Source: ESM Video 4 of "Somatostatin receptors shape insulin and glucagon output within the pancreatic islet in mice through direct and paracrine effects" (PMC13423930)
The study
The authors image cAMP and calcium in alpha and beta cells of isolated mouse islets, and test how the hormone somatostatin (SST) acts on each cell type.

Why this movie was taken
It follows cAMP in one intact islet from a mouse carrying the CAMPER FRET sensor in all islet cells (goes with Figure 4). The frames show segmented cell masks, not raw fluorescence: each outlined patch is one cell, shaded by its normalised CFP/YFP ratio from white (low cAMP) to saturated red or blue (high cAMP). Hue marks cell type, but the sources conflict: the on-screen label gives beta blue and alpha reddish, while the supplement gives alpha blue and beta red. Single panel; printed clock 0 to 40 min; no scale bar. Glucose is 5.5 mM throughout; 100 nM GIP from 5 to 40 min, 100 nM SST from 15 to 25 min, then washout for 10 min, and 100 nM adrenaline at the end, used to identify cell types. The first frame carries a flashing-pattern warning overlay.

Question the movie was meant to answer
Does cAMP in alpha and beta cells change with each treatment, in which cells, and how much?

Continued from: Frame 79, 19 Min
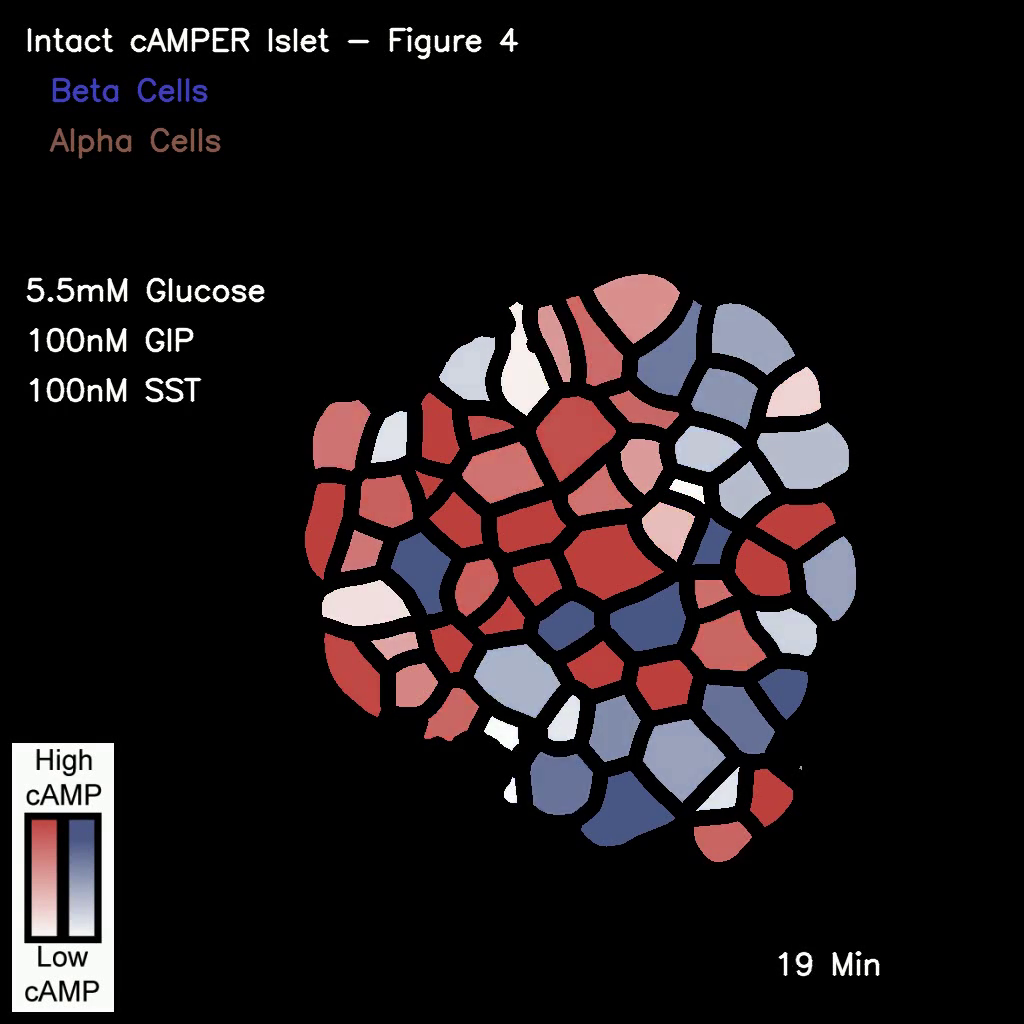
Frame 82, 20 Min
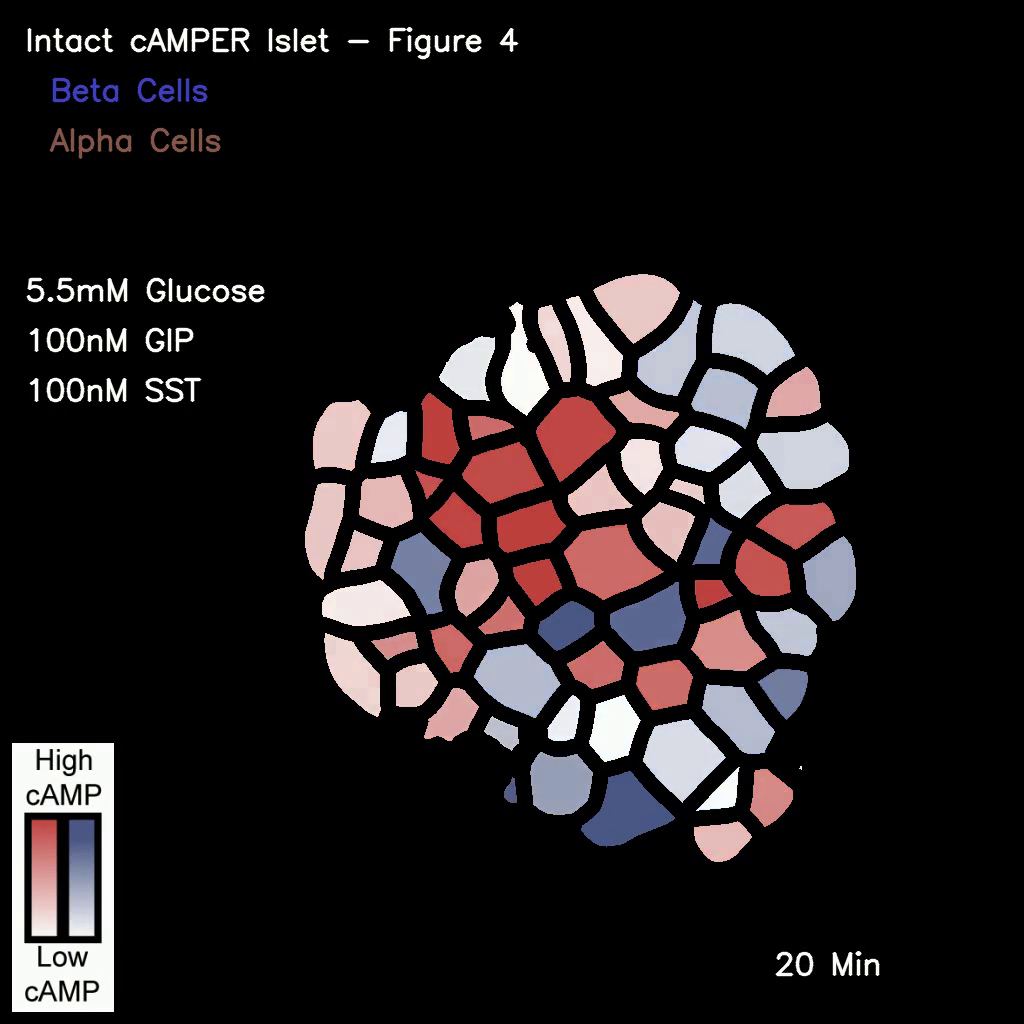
SST is now probably suppressing cAMP production across much of the islet, in both cell classes. By 20 min, 19 of 25 alpha-class and 27 of 39 beta-class cells stand clearly below their 18 min level. Left-flank beta-class cells, most of them moderate to saturated at 19 min, fall stepwise to pale levels together, and those at the upper margin fall too. Alpha-class cells lose further ground: the upper-right group pales and one lower cell drops to the floor, taking the class to about four tenths of the scale. SST receptors inhibiting adenylyl cyclase through Gi explain this better than earlier cell-by-cell drift. In mouse alpha cells, SST has been seen to lower cAMP directly (PMC6560012).

A cluster of interior beta-class cells resists: most stay near the ceiling, which argues against a uniform ratio shift. The large central beta-class cell only begins to fade, as slow SST penetration would predict. The two central alpha-class cells dip and largely recover, and a large one at the bottom edge stays saturated, so receptor number or GIP drive probably matters as well as exposure.

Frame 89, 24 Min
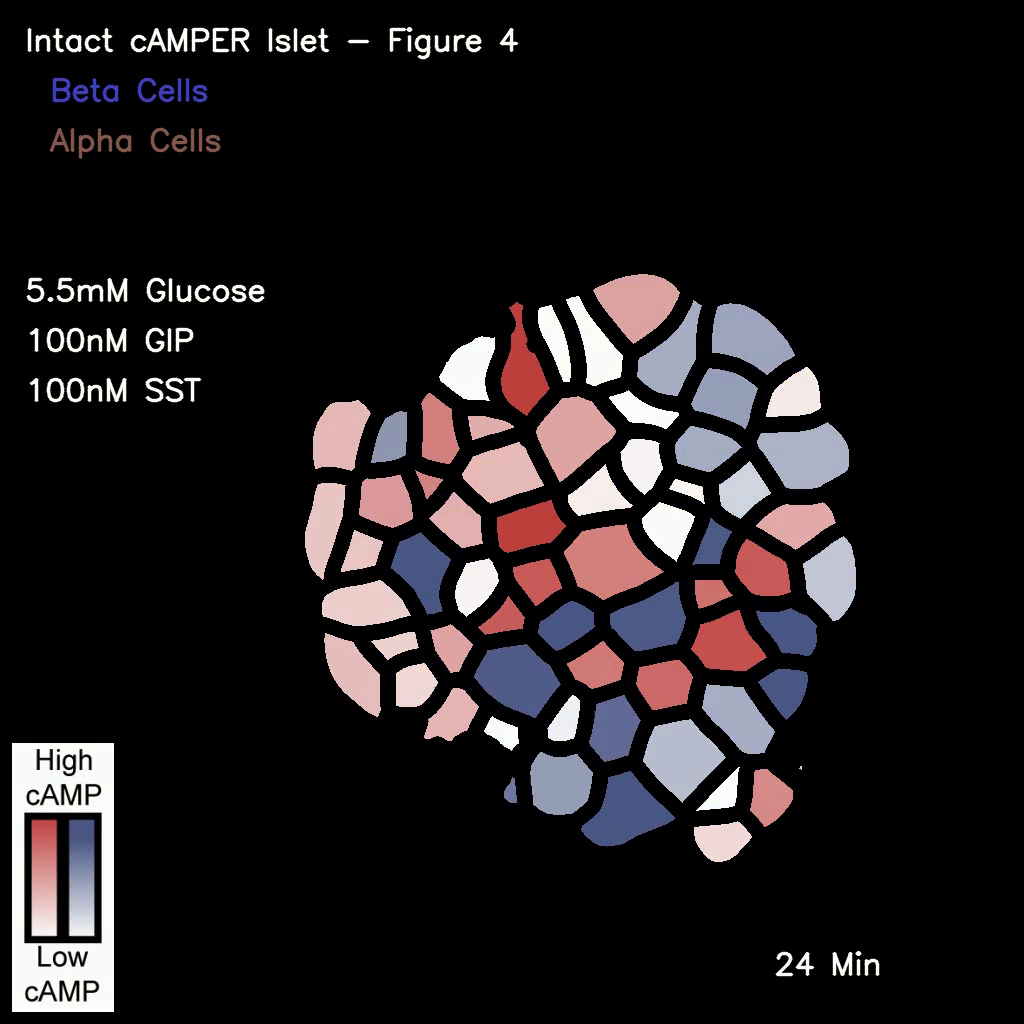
SST restraint has now probably spread into the islet's upper interior in beta-class cells, while alpha-class cells partly escape it. The large interior beta-class cells that sat near the ceiling at 20 min lose much of their cAMP by 22 min and stay lower, and several just to their right reach the floor. That cluster was late rather than resistant, as slow penetration would predict. Suppression is incomplete: one interior beta-class cell remains saturated, some on the right stay high, and a narrow upper-margin one rebounds from the floor to the ceiling.

Among alpha-class cells, 12 of 25 regain cAMP and only two lose it. The large lower interior cell rises steadily to near saturation and the upper-right group partly recovers, with fluctuations. As a class they climb from about four to six tenths of the scale, still short of their level before SST. SST receptors may be desensitising there, GIP drive may be outweighing Gi inhibition, or part of the 20 min trough may have been a brief solution-change effect. Opposite changes in the two classes argue against uniform ratio drift.

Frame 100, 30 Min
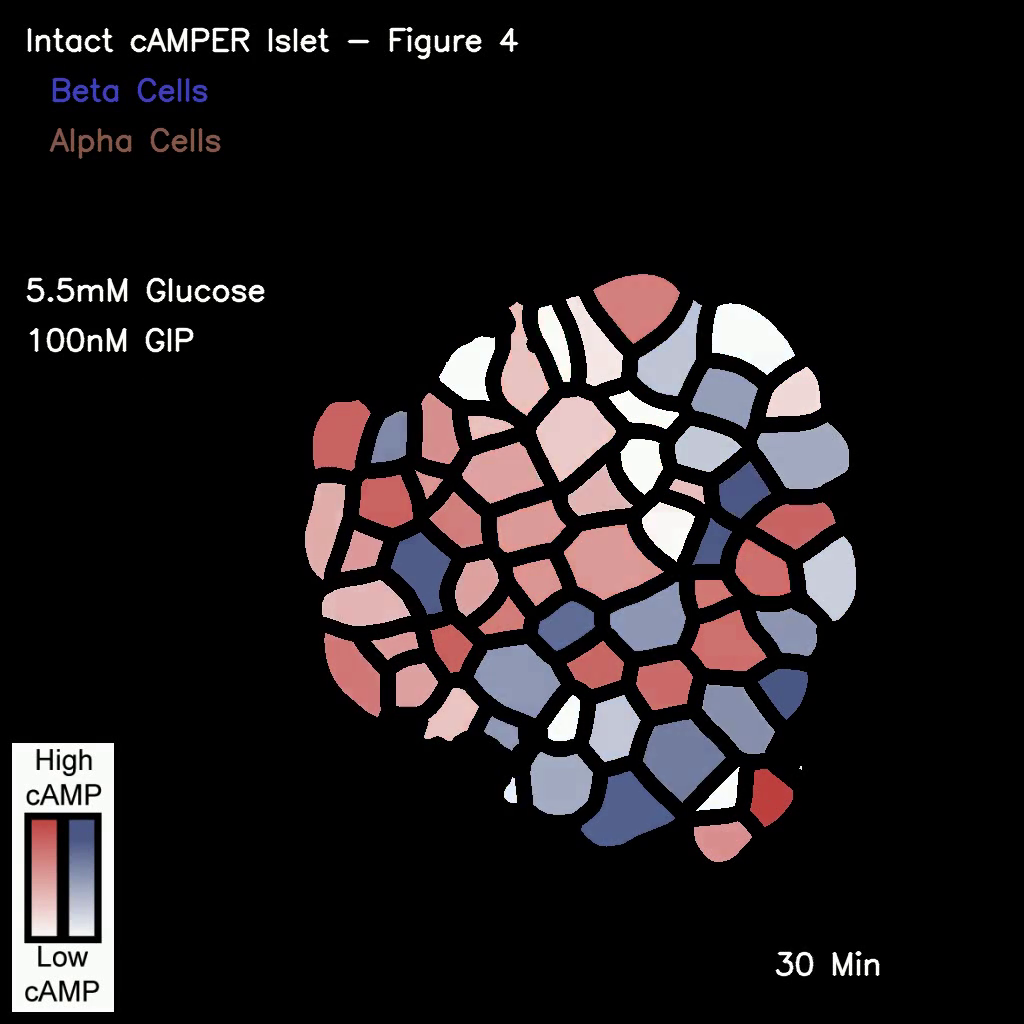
Removing SST seems to release cAMP production in beta-class cells at the islet's edge. SST leaves the label at 28 min, and by 30 min several left-flank beta-class cells that had stayed pale climb to mid-scale or higher, as do the pair at the lower right margin and, with fluctuations, the large upper-margin cell. Because GIP is still present, this supports reversible Gi inhibition rather than lasting desensitisation of GIP receptors.

Recovery is partial. Most large interior beta-class cells do not rebound: the previously saturated one falls to a moderate level and the central one fades. SST may be clearing slowly from the core, or GIP drive may be waning there. The narrow upper-margin cell drops too, so washout does not explain every change.

Alpha-class cells rise together only briefly: about half gain cAMP between 26 and 28 min, then the class slips back by 30 min. The large lower interior cell began falling before washout. With clearance still under way, this does not yet show how much SST was holding them down.

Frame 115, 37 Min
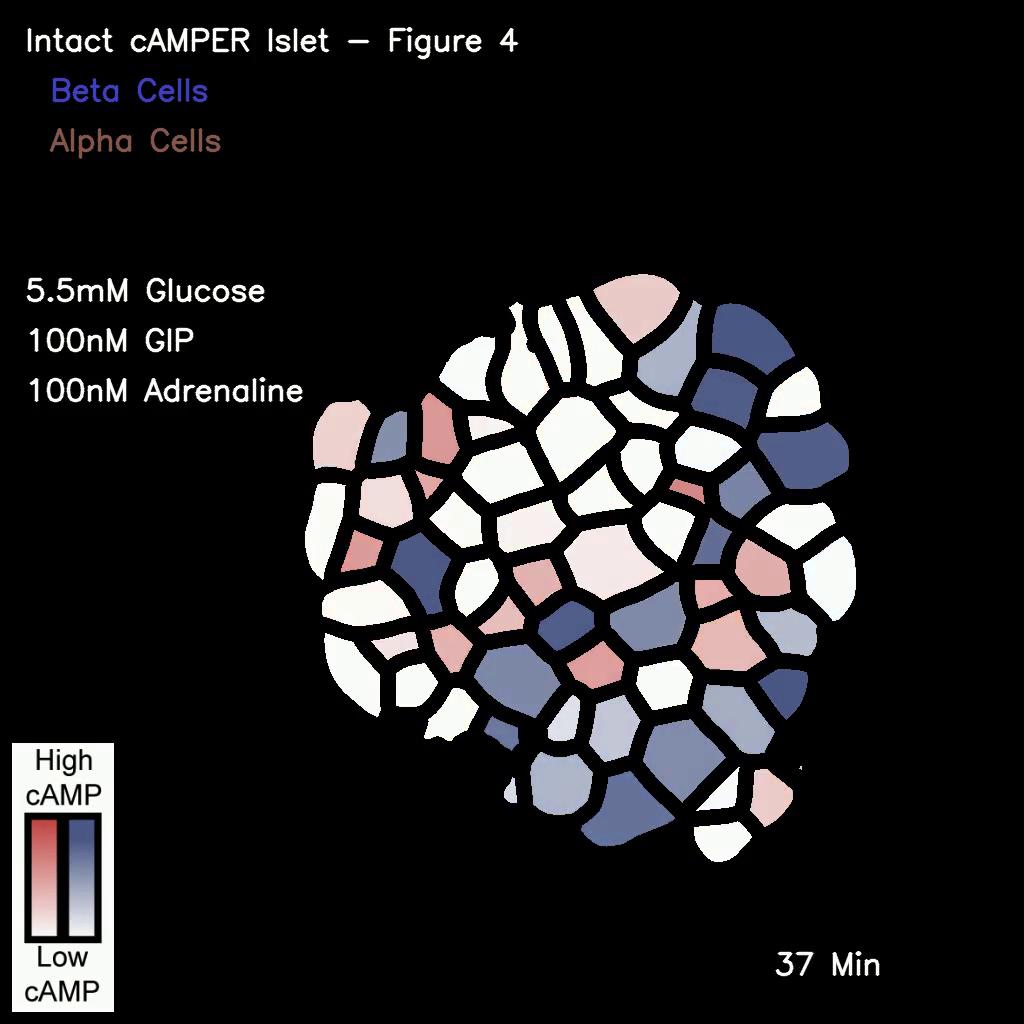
Adrenaline now supports the supplement's cell typing over the on-screen label. By 37 min, the first adrenaline-labelled minute, nearly all beta-class cells drop together from moderate or saturated levels to pale or the floor, despite continuing GIP, as expected from alpha2-adrenoceptors inhibiting adenylyl cyclase through Gi. Among alpha-class cells, three at the upper right reach or approach the ceiling and a central one rises, while most hold, fitting beta-adrenoceptors acting through Gs. The right-edge cell fades, and GIP drive or saturation may mask further rises. Adrenaline has separated the two types by cAMP in this way before, though not every beta cell falls (PMC6560012).

Before adrenaline, SST washout let cAMP recover in both classes. Between 30 and 31 min, 14 of 25 probable alpha and 27 of 39 probable beta cells rise and almost none fall. The large central beta cell climbs and largely holds; the upper interior stays weak. Beta cells keep this gain until adrenaline, whereas alpha cells drift down again by 35-36 min. Reversible SST suppression of cAMP therefore probably acts in both cell types, and more lastingly in beta cells.

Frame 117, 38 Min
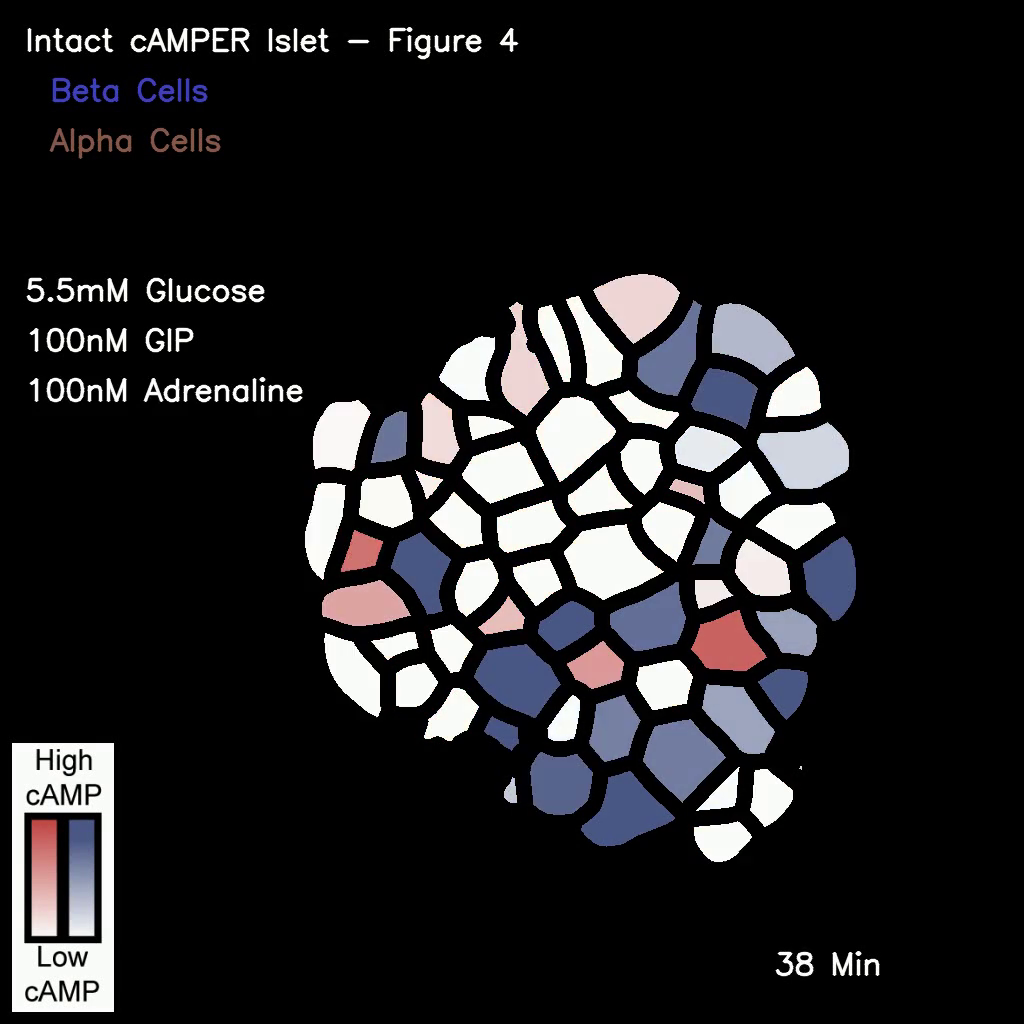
Adrenaline is now separating the two cell classes more clearly, which strengthens the supplement's typing. The probable alpha cells that had mostly held at 37 min now raise their cAMP across the lower islet. The large lower interior cell reaches the ceiling, the central one climbs, and several cells along the lower margin rise and stay raised. Beta-adrenoceptors acting through Gs, on top of GIP, would explain this, with slower delivery accounting for the delay.

Most probable beta cells keep losing cAMP. Interior and left-flank cells still moderate at 37 min reach the floor or near it, as alpha2-adrenoceptor/Gi inhibition of adenylyl cyclase would predict.

Neither response is uniform. Two outer upper-right alpha cells fall steeply from the ceiling, perhaps through receptor desensitisation or phosphodiesterase feedback, while the right-edge cell jumps from the floor to the ceiling. One right-side probable beta cell dips, then surges, and two left-flank ones rise, so escape from Gi inhibition, misassignment or ratio noise remains possible.

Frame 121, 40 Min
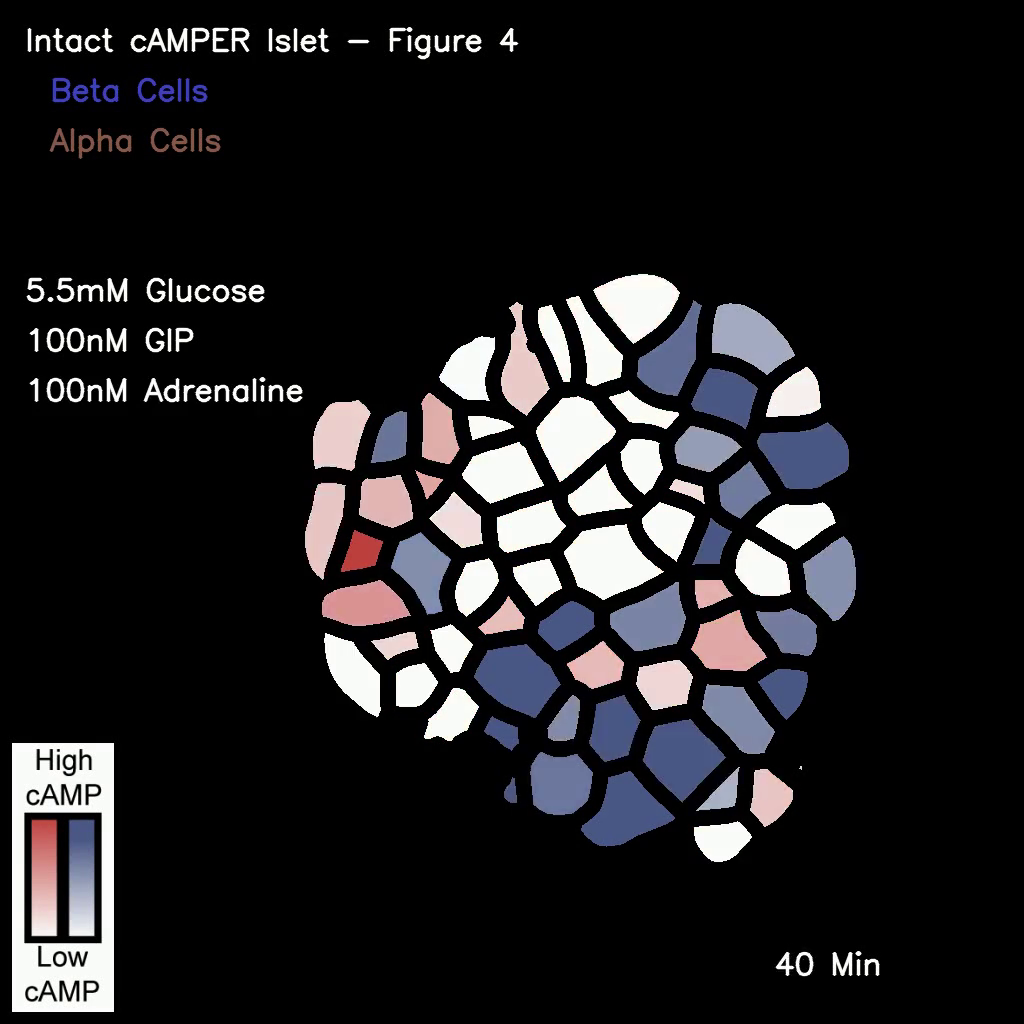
Adrenaline holds the two cell classes apart to the end of the recording, supporting the identities. Large interior probable beta cells stay at the CAMPER floor, as sustained alpha2-adrenoceptor/Gi inhibition predicts. Most lower probable alpha cells stay moderate to saturated, and several end higher than at 38 min, fitting continued Gs drive.

Suppression loosens at the islet's edge: several neighbouring left-flank probable beta cells rise from near the floor within 38 min and remain pale to moderate, and one beside them, never fully suppressed, ends at the ceiling. Continuing GIP drive or waning Gi signalling could explain this. An adjacent probable alpha cell falls meanwhile, arguing against a shared ratio shift.

Individual cells still fluctuate. The right-side probable beta cell that surged loses much of its gain, and the right-edge alpha cell falls from the ceiling before partly recovering. One of the two outer upper-right alpha cells that had faded is back at the ceiling by 40 min, so lasting receptor desensitisation was probably the wrong explanation there.

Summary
Alpha and beta cells in this islet share GIP and SST inputs that converge on adenylyl cyclase: GIP through Gs raises cAMP, SST through Gi opposes it. I use the supplement's identities, opposite to the on-screen labels, because adrenaline supports them. The probable beta cells are also the more numerous class (39 of 64 cells) and form much of the interior, as expected in mouse.

Resting cAMP was uneven and drifted down until 8 min. GIP, labelled from 7 min, raised it in both classes, peaking across the islet at 11-12 min. With SST labelled from 17 min, probable alpha cells dropped together at 19-20 min; beta cells fell first at the margin (19-20 min), then in the interior (by 22 min). Alpha cells partly recovered while SST was still present; beta cells stayed low. After SST left the label at 28 min, both classes rose by 31 min. Adrenaline, labelled from 37 min, lowered cAMP in most beta cells and maintained, then raised it in most alpha cells.

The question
Largely answered for direction and cell type. GIP raises cAMP in both classes, from near the floor to about 0.9 of the display scale. SST probably lowers it in both. Alpha cells fall from about 0.75 (0.81 at 18 min) to 0.43 at 20 min, regain about 0.6 by 24 min, and reach about 0.7 briefly at 31 min. Beta cells fall from 0.86 to 0.45 by 24-27 min, with 35 of 39 reduced, and regain about 0.7 by 34 min. So suppression is sustained in beta cells and partly escaped in alpha cells. Adrenaline separates the classes most clearly: beta cells fall to 0.06-0.18, while alpha cells end near 0.8.

These are class averages on a normalised, saturating display, not cAMP concentrations. This is one islet without a GIP-only control. In the study's other cAMP islet, alpha cells held about 0.9 on GIP alone until SST, and both classes then dropped. Its alpha cells also dipped briefly at later solution changes, so part of the sharp trough here may be a switching effect.

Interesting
1. Probable alpha cells lost cAMP under SST, then partly regained it with SST still present, while beta cells did not. SST receptor desensitisation, stronger GIP drive or a brief solution-change dip could explain this. In other work SST lowered cAMP in most mouse alpha cells through Gi (PMC6560012). Fairly sure of the pattern, unsure of the cause. Test with a mock solution change, longer SST, and pertussis toxin, with glucagon measured in parallel.

2. About half of the alpha cells declined modestly between 13 and 18 min, mostly before SST could act, with rebounds. Phosphodiesterase feedback, transient receptor desensitisation, SST from local delta cells or ratio noise could explain it. Fairly sure of the decline, unsure of its cause. Test with GIP alone, phosphodiesterase inhibitors and SST-receptor antagonists.

3. Several left-flank probable beta cells escaped adrenaline; one is at the ceiling at 40 min, while interior ones sit at the floor. Weak alpha2-adrenoceptor signalling, persistent GIP drive or misassigned identity could be responsible. Low confidence in a true beta subtype. Test by staining the same cells for insulin and glucagon afterwards, and by applying a selective alpha2 agonist with and without GIP.

